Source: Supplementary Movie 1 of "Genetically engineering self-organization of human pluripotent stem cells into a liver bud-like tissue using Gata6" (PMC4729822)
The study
The authors put a doxycycline (Dox)-inducible GATA6 transgene into human induced pluripotent stem cells (hiPSCs) by lentivirus. Cells receive different transgene copy numbers, so GATA6 levels vary widely across the population. They then follow what the cultures become over the next weeks.

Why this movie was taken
It follows the first days of Dox treatment in live culture. GATA6-engineered hiPSCs were seeded at about 26,000 cells per cm2 on Matrigel in a six-well plate and given Dox (1,000 ng/ml); filming began the next day (day 1 to day 5), on a Leica DMI6000 microscope in an incubation chamber. The view is greyscale transmitted light with no fluorescent marker visible, and looks like one field stitched from tiles. Images were taken every 30 min for 90 h; the yellow bar at the bottom shows hours from 0 to 90. The last frame is black apart from this bar. No scale bar is visible; which hiPSC line and GATA6 construct were used is not stated.

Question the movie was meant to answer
How do the appearance and arrangement of the cells change, if at all, during about four days of GATA6 induction?

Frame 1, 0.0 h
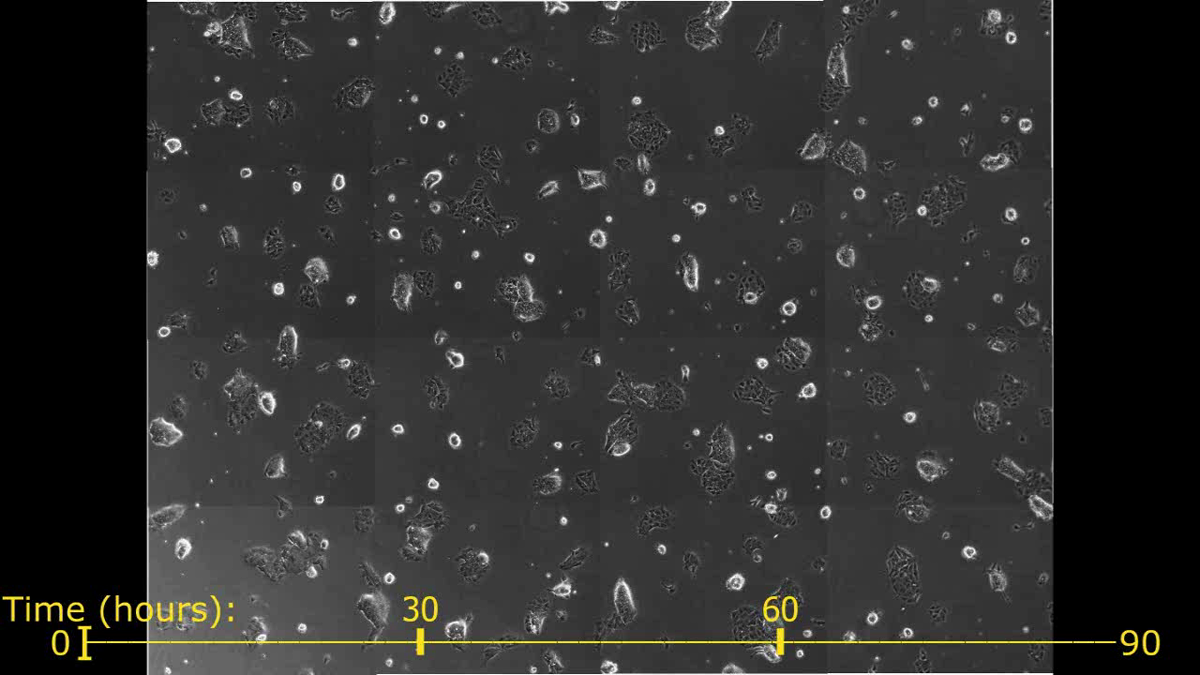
Human pluripotent stem cells normally grow as tight epithelial colonies: E-cadherin joins neighbours, integrins grip the Matrigel, and OCT4, SOX2 and NANOG keep the cells undifferentiated and dividing. Here Dox switches on a lentiviral GATA6 transgene. In other work GATA6, a zinc-finger transcription factor that can open closed chromatin, pushes pluripotent cells toward endoderm and represses the pluripotency network. Because transgene copy number differs from cell to cell, one dish holds a range of GATA6 doses, and the experiment asks how such a mixed population rearranges itself.

At the start of filming the cells have settled as many small, separate islands with wide bare matrix between them, so they have room to spread, migrate and proliferate. The islands already differ. Some are compact with a bright phase rim, as expected of thick, tightly cohesive colonies; others lie flat, with individual cells discernible and ragged margins, and a few join both forms side by side. Small, rounded, very bright bodies are probably loosely attached, dividing or dying cells and small clumps.

Dox has been present for about a day, so this is not an uninduced baseline. The flat islands may already be responding to GATA6, but without a marker, differences in attachment after seeding could explain them equally well.

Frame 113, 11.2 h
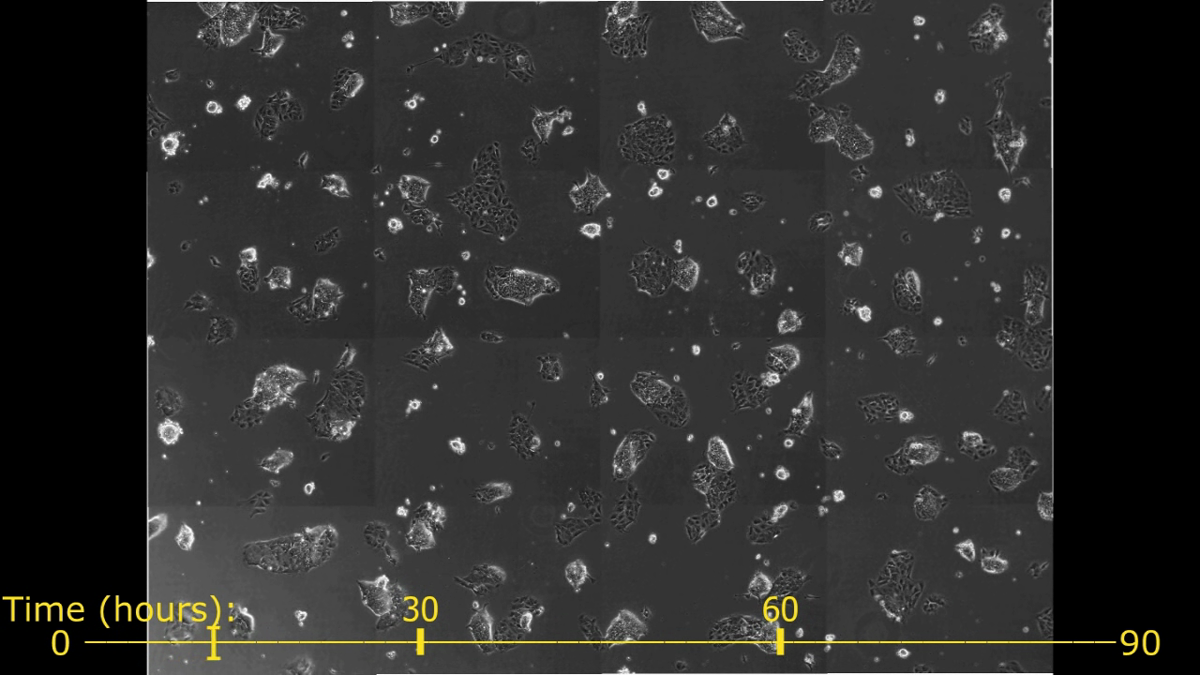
The islands are migrating and merging, so the culture now holds fewer, larger clusters. Meeting is probably driven by actin-based protrusion on Matrigel, and the joined state held by cadherin contacts. A two-lobed compact island rounded into a single elongated one within about 2 h. Nearby, two flat islands met by about 6 h and stayed joined, while a compact clump was absorbed into a mixed island that became thicker and brighter. Because 11 h is shorter than a typical hiPSC cell cycle, fusion and spreading probably explain this enlargement better than division alone.

Several compact clumps have also exchanged smooth rims for angular, pointed margins, which suggests stronger traction on the matrix. Some small bright bodies spread or joined islands, so those were living cells or clumps rather than dying ones.

Compact and flat territories often remain distinct after contact. That could reflect different GATA6 doses and adhesion, but incomplete spreading after seeding still fits.

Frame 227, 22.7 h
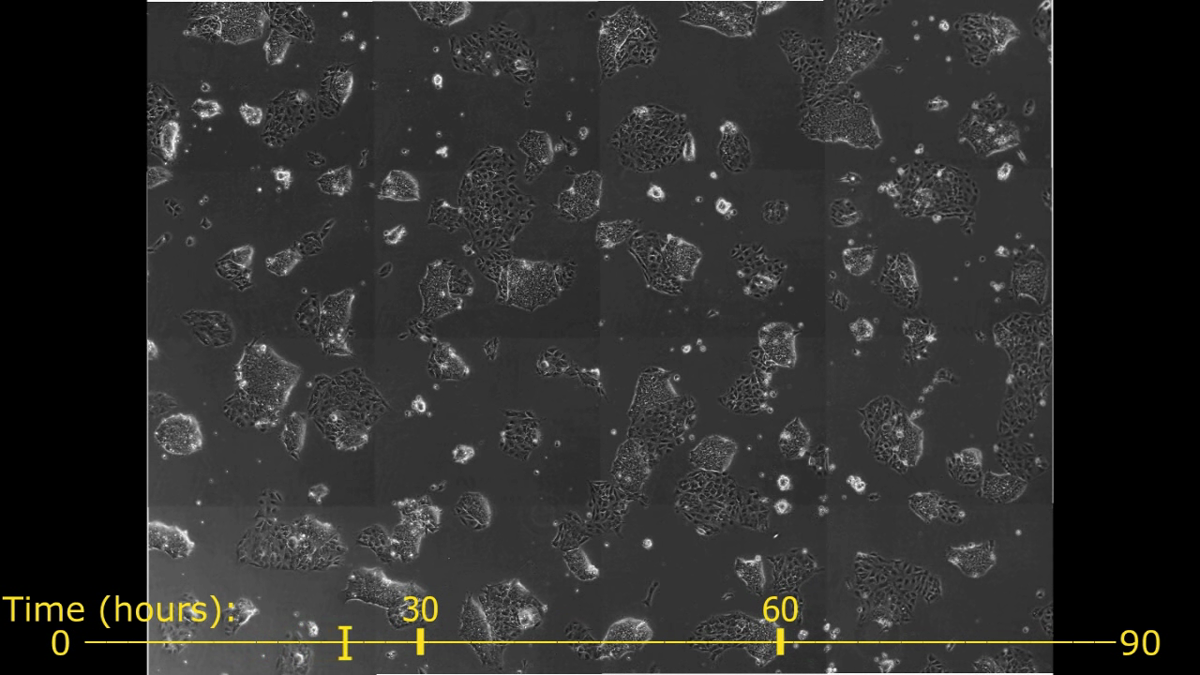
The clumps are relaxing into broad, adherent sheets while continuing to merge, and two kinds of epithelium are becoming easier to tell apart. One small round clump at the left spread steadily into a disc nearly twice as wide. The compact part of a mixed island lost much of its bright rim and roughly doubled in area, while its flat, looser cells stayed along one side. Across the field the cells now cover nearly 40% of the matrix, against just over a quarter at 11 h. Integrin adhesion and actin protrusion probably drive this thinning. Nearly a day into filming, division probably adds cells too, though single mitoses cannot be followed here.

Flat groups also join compact ones: one merged with a neighbouring clump by about 19 h, and others now form large composite islands.

Incomplete spreading now explains the difference less well: after flattening, many compact domains remain finely packed with smooth edges, beside flat domains of larger-looking, separately outlined cells. Different GATA6 doses altering adhesion and cortical tension could maintain these borders, but without a marker that remains a guess.

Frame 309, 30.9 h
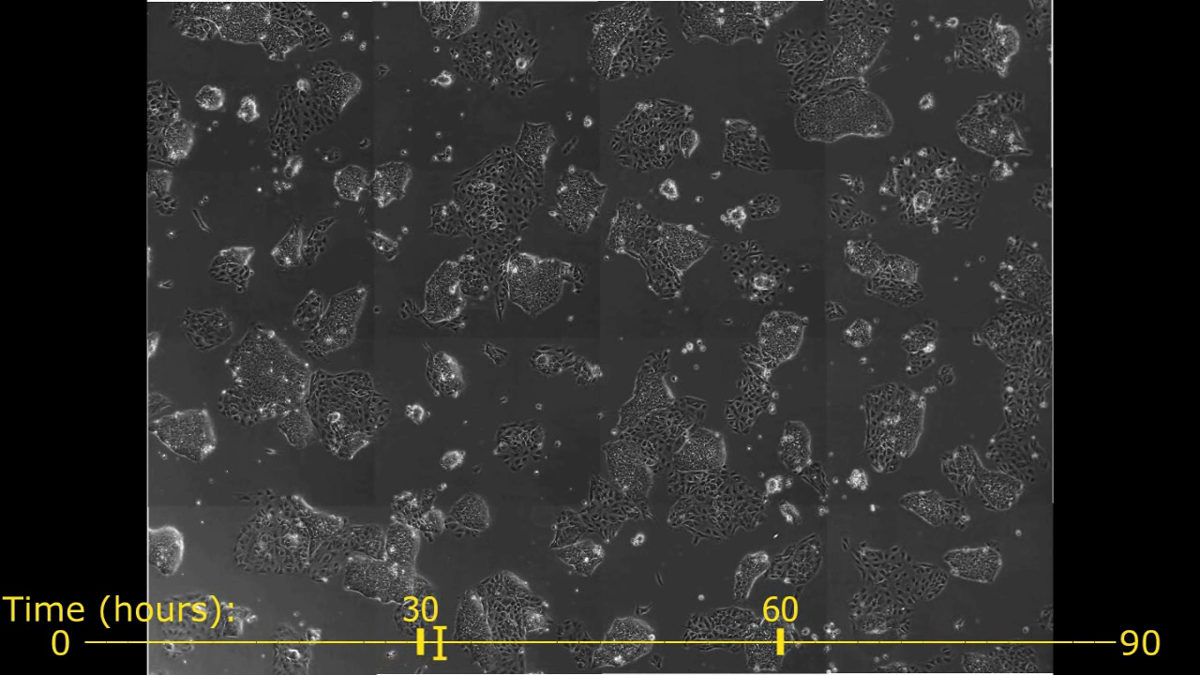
Contact is joining islands faster than it mixes them, which suggests that compact and flat cells adhere across a shared border while preferring their own kind. A large mixed island met its flat neighbour at about 25 h, took in the small clump between them, and by 31 h the seam was still easy to trace. In another mixed island, the flat cells drew together into a rounded lobe with a cleft along the compact sheet, so that border sharpened. Differences in cadherin adhesion or cortical actomyosin tension would produce such sorting, and uneven GATA6 dose could be their source, but neither is visible here.

Elsewhere, a compact clump docked onto the large flat island by about 27 h and remains a distinct wedge. Thick clumps keep flattening, and many compact sheets are broader with finely packed cells, so spreading and probably proliferation continue. Growth is uneven: some small flat groups barely enlarged, and wide bare matrix remains, so crowding is unlikely to be forcing these borders.

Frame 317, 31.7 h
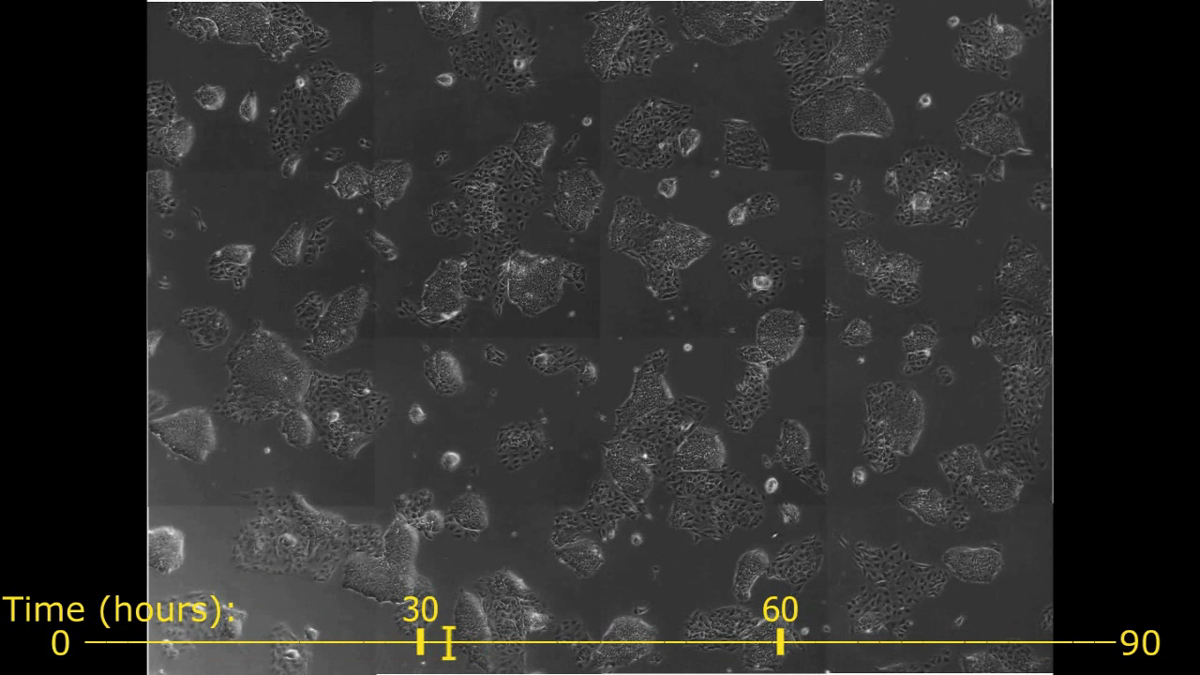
The culture has abruptly shed its loosely attached cells, while the islands hold their ground. Between 30.9 and 31.2 h, more than half of the small bright bodies disappeared across the whole field, both from bare matrix and from atop the sheets. Simultaneous loss everywhere points to a medium change rather than a wave of death or engulfment. Those removed were probably dead or dying cells and debris, which hiPSC cultures commonly shed, although some living cells seen settling earlier did attach.

Every sizeable island stayed in place, showing firm integrin-based anchorage. The compact islands also kept their outlines: the one at the left edge still has its pointed tip and lower corner, and looks rounder at its other corners mainly because bright bodies stuck there have gone. Some small ragged clumps became smooth in the same way, by losing the cells clinging to them. No general relaxation or tightening of the sheets can be read from this step, and the image is also softer for about half an hour.

Most compact–flat borders persist, so surface debris did not create the distinction. Less brightness here should not be read as faster flattening.

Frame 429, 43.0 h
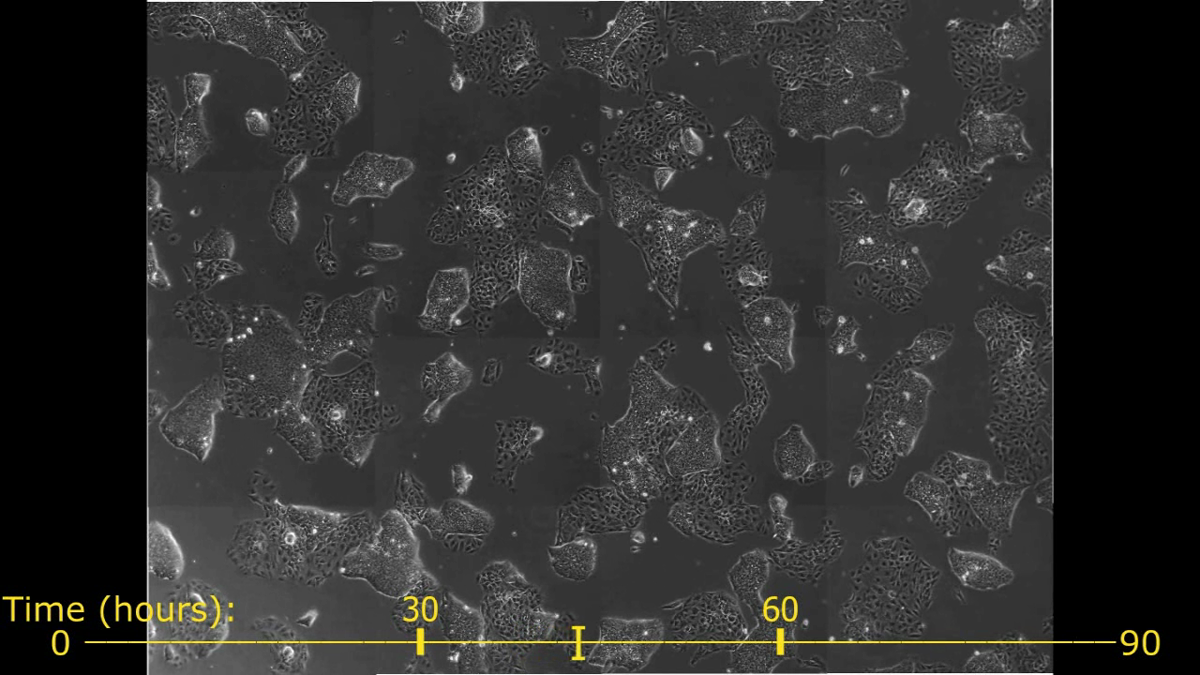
The compact sheets are pulling themselves taut while islands keep bridging into a connected network. In the hours after the medium change corners became more prominent: by about 35–37 h several compact islands had bright, concave margins strung between pointed anchor sites, and the compact island near the centre drew out into a long-tipped star. That is the shape expected when contractile actomyosin cables span strong integrin adhesions. It developed over hours, so it is better read as part of spreading and traction than as an immediate reaction to fresh medium.

The large compact island on the left linked with its upper neighbour by about 35 h and with a small flat group by about 39 h, enclosing a bare gap. Two touching compact islands became one sheet, while a small clump elongated and docked onto the island above it.

Joining still does not erase identity: the compact–flat seam in the left island remains traceable. Bright round bodies have reaccumulated, many on compact sheets. Some persist for hours in clusters, suggesting extruded or dying cells, though brief mitotic rounding could contribute.

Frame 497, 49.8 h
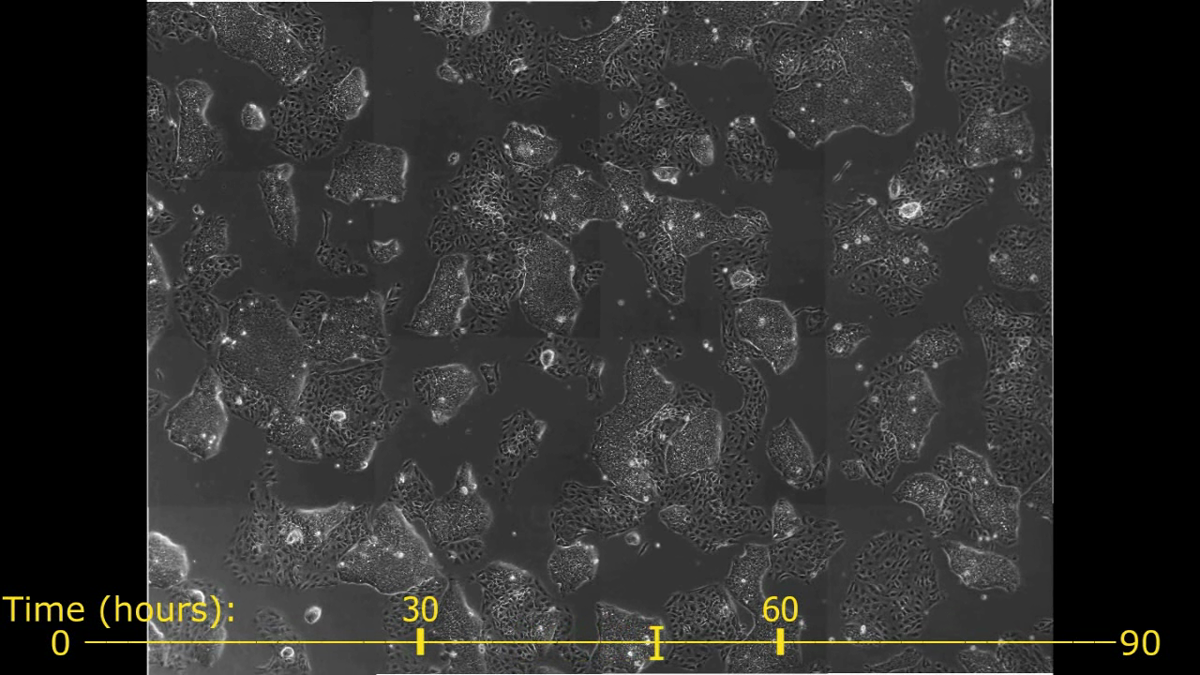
The compact sheets are growing broader and fusing with one another, while their traction keeps reshaping free edges. On the left, the elongated compact island filled in the concavities between its tips and became a nearly square block. A neighbour lower down withdrew its tail into a rounder sheet by about 48–50 h. Corners are therefore temporary anchor sites: cells probably advance between them by lamellipodia, or release adhesions and let cortical tension draw the tail in. Division probably contributes to the added area.

Compact partners can merge almost seamlessly: at upper right, two adjoining compact domains now read largely as one sheet. The central star has also linked with the compact island beside it, and the gap enclosed in the large left island has narrowed almost to closure.

By contrast, compact–flat seams there and in the lower central island remain traceable. This supports preferential cohesion among like cells, though GATA6 dose is still only a candidate cause. Bright bodies persist on many compact sheets, favouring retained dead cells over brief mitoses.

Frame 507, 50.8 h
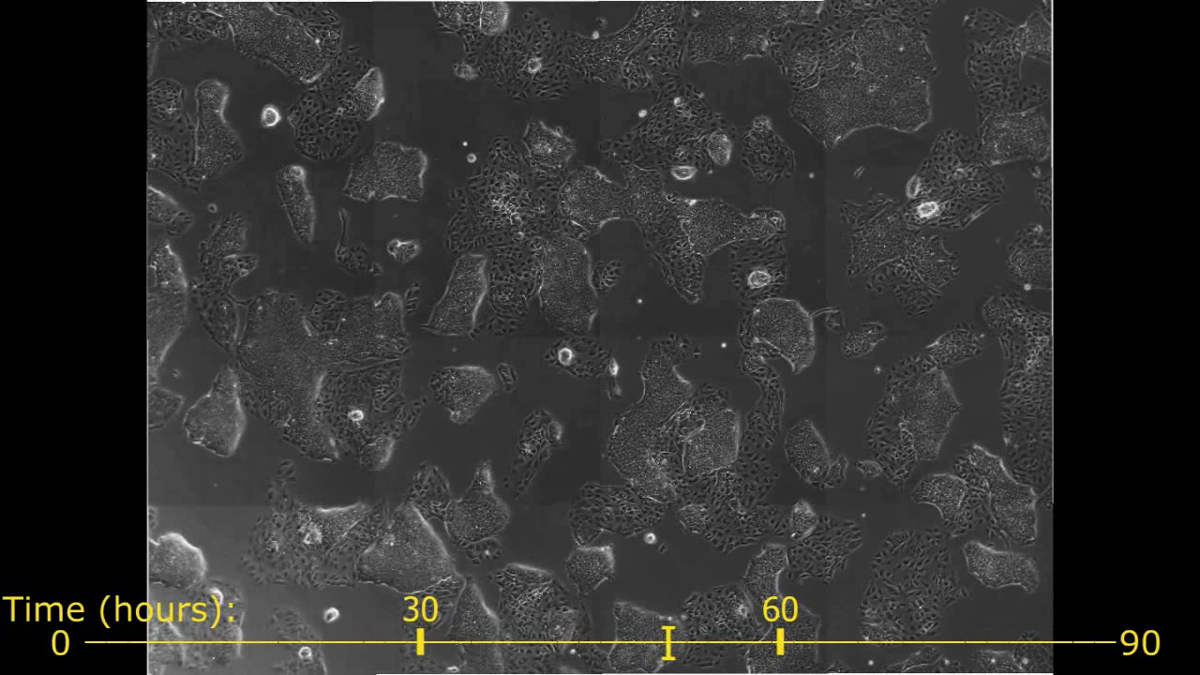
The culture has shed its loosely held cells a second time. Between about 50.0 and 50.5 h, most small bright bodies left the compact sheets and bare matrix together, while the whole field jumped sideways, pointing to another medium change about 19 h after the first. Such synchronous loss supports the view that most were dead or extruded cells, since mitotic cells would not all vanish at once. A few larger bright-rimmed clumps stayed, so they are better anchored.

The islands kept their neighbours, compact–flat borders and, for the most part, their outlines. Once the sideways jump is allowed for, the large upper-right sheet has the same scalloped edge as before. The nearly square sheet on the left bows only slightly more between its corners, and a small rounded island low in the centre shows sharper corners, partly because bright bodies no longer hide its margin. The compact sheets therefore stay under a similar, anchored tension through the exchange; a small rise in actomyosin pull at a few free edges is possible but not clear.

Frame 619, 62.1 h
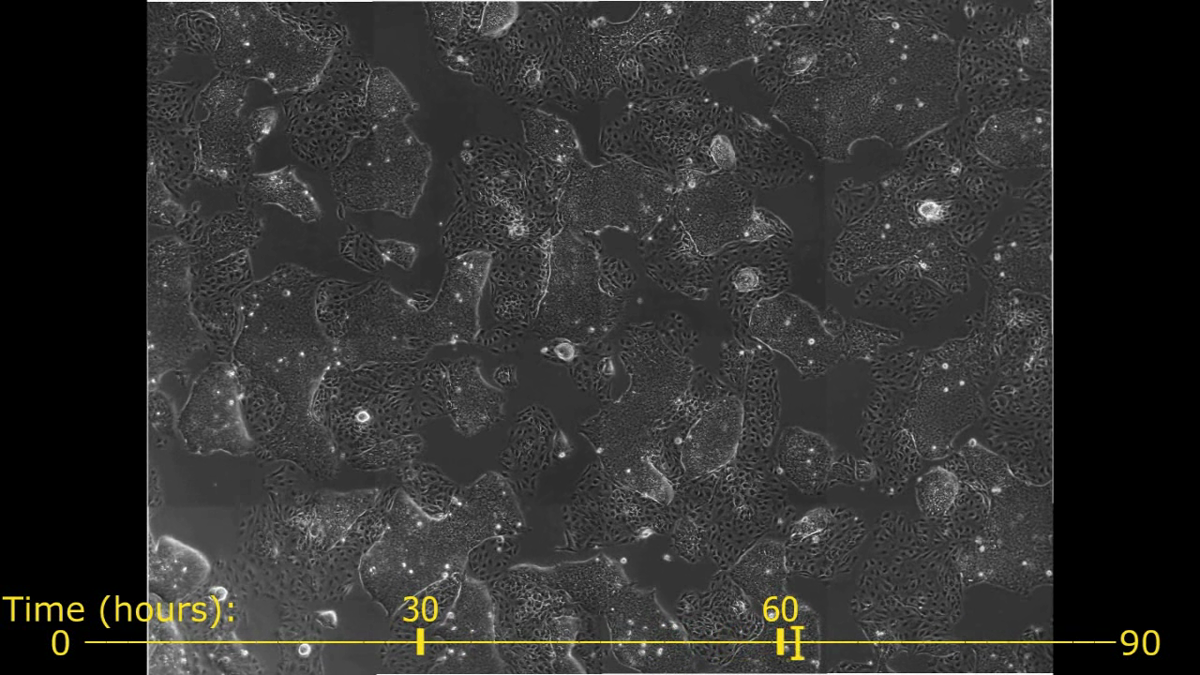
The compact sheets are fusing into larger plates while flat domains fill in around them, closing much of the bare matrix. At lower left, two compact neighbours became one sheet by about 56 h. The upright compact island stretched toward the large left island and joined it by about 60 h, and the nearly square sheet merged with the compact cells above it. Thick clumps also flattened. Spreading and division probably both contribute over these 11 h.

Compact sheets join readily, yet the flat patch in the left island still meets its compact neighbour along a sharp, curved seam. That persistence, even with close packing, strengthens the case for differential adhesion or border tension, though GATA6 dose remains unseen.

Small bright bodies returned by about 54 h and became numerous by 62 h, mostly on compact sheets. These probably include dead cells extruded from the dense epithelium, though cell loss may be easier to see there, and rounded mitotic cells could contribute.

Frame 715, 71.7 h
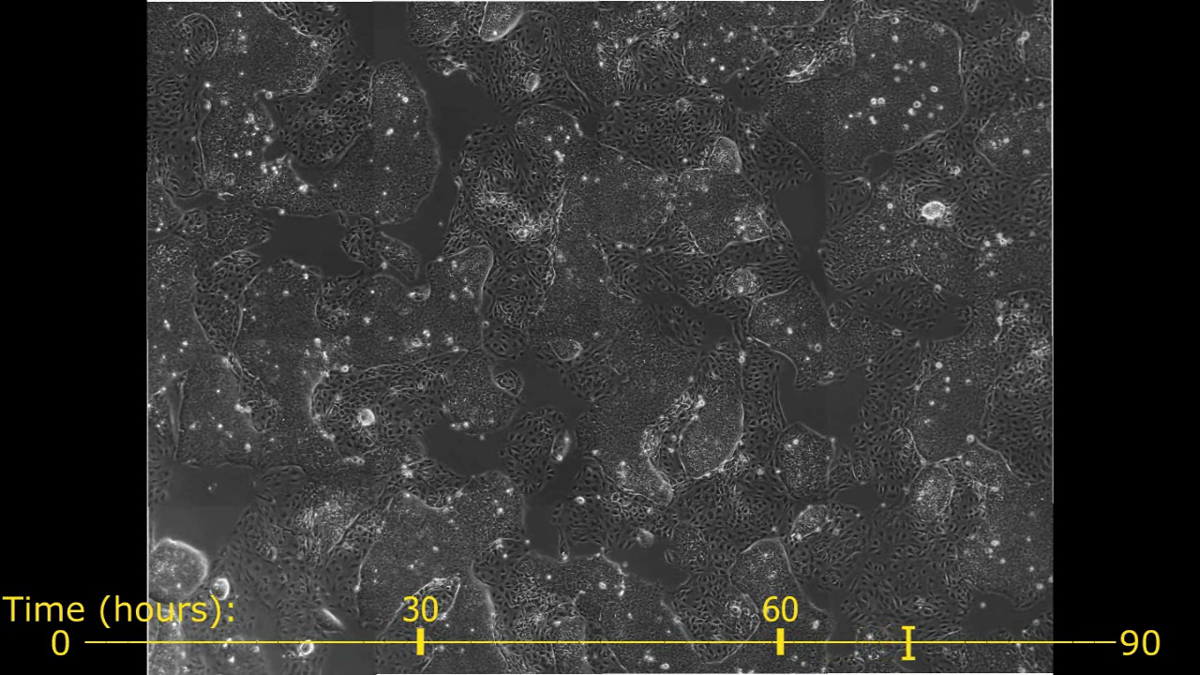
The culture is approaching confluence, with compact sheets and flat cells closing the remaining matrix from both sides but still keeping separate territories. At upper left, the small pointed compact island extended toward the large sheet beside it, met it by about 67 h and then broadened into a joint sheet. At upper centre, adjoining compact domains now read as one plate. Many free edges lost their bright rims as they met neighbours, probably because new cell–cell junctions replaced taut outer margins.

Flat cells are becoming more crowded. In the left island they remain enclosed by a curved compact border, with elongated cells aligned along it. In the lower central island, flat cells beside an oval compact domain thickened into a bright ridge, suggesting that they pile up against the boundary rather than intermix. Differential adhesion or border tension would explain this; their link to GATA6 dose is still a guess.

Bright bodies accumulated steadily, mainly on compact sheets, consistent with increasing cell extrusion and death at high density, although some may be mitotic.

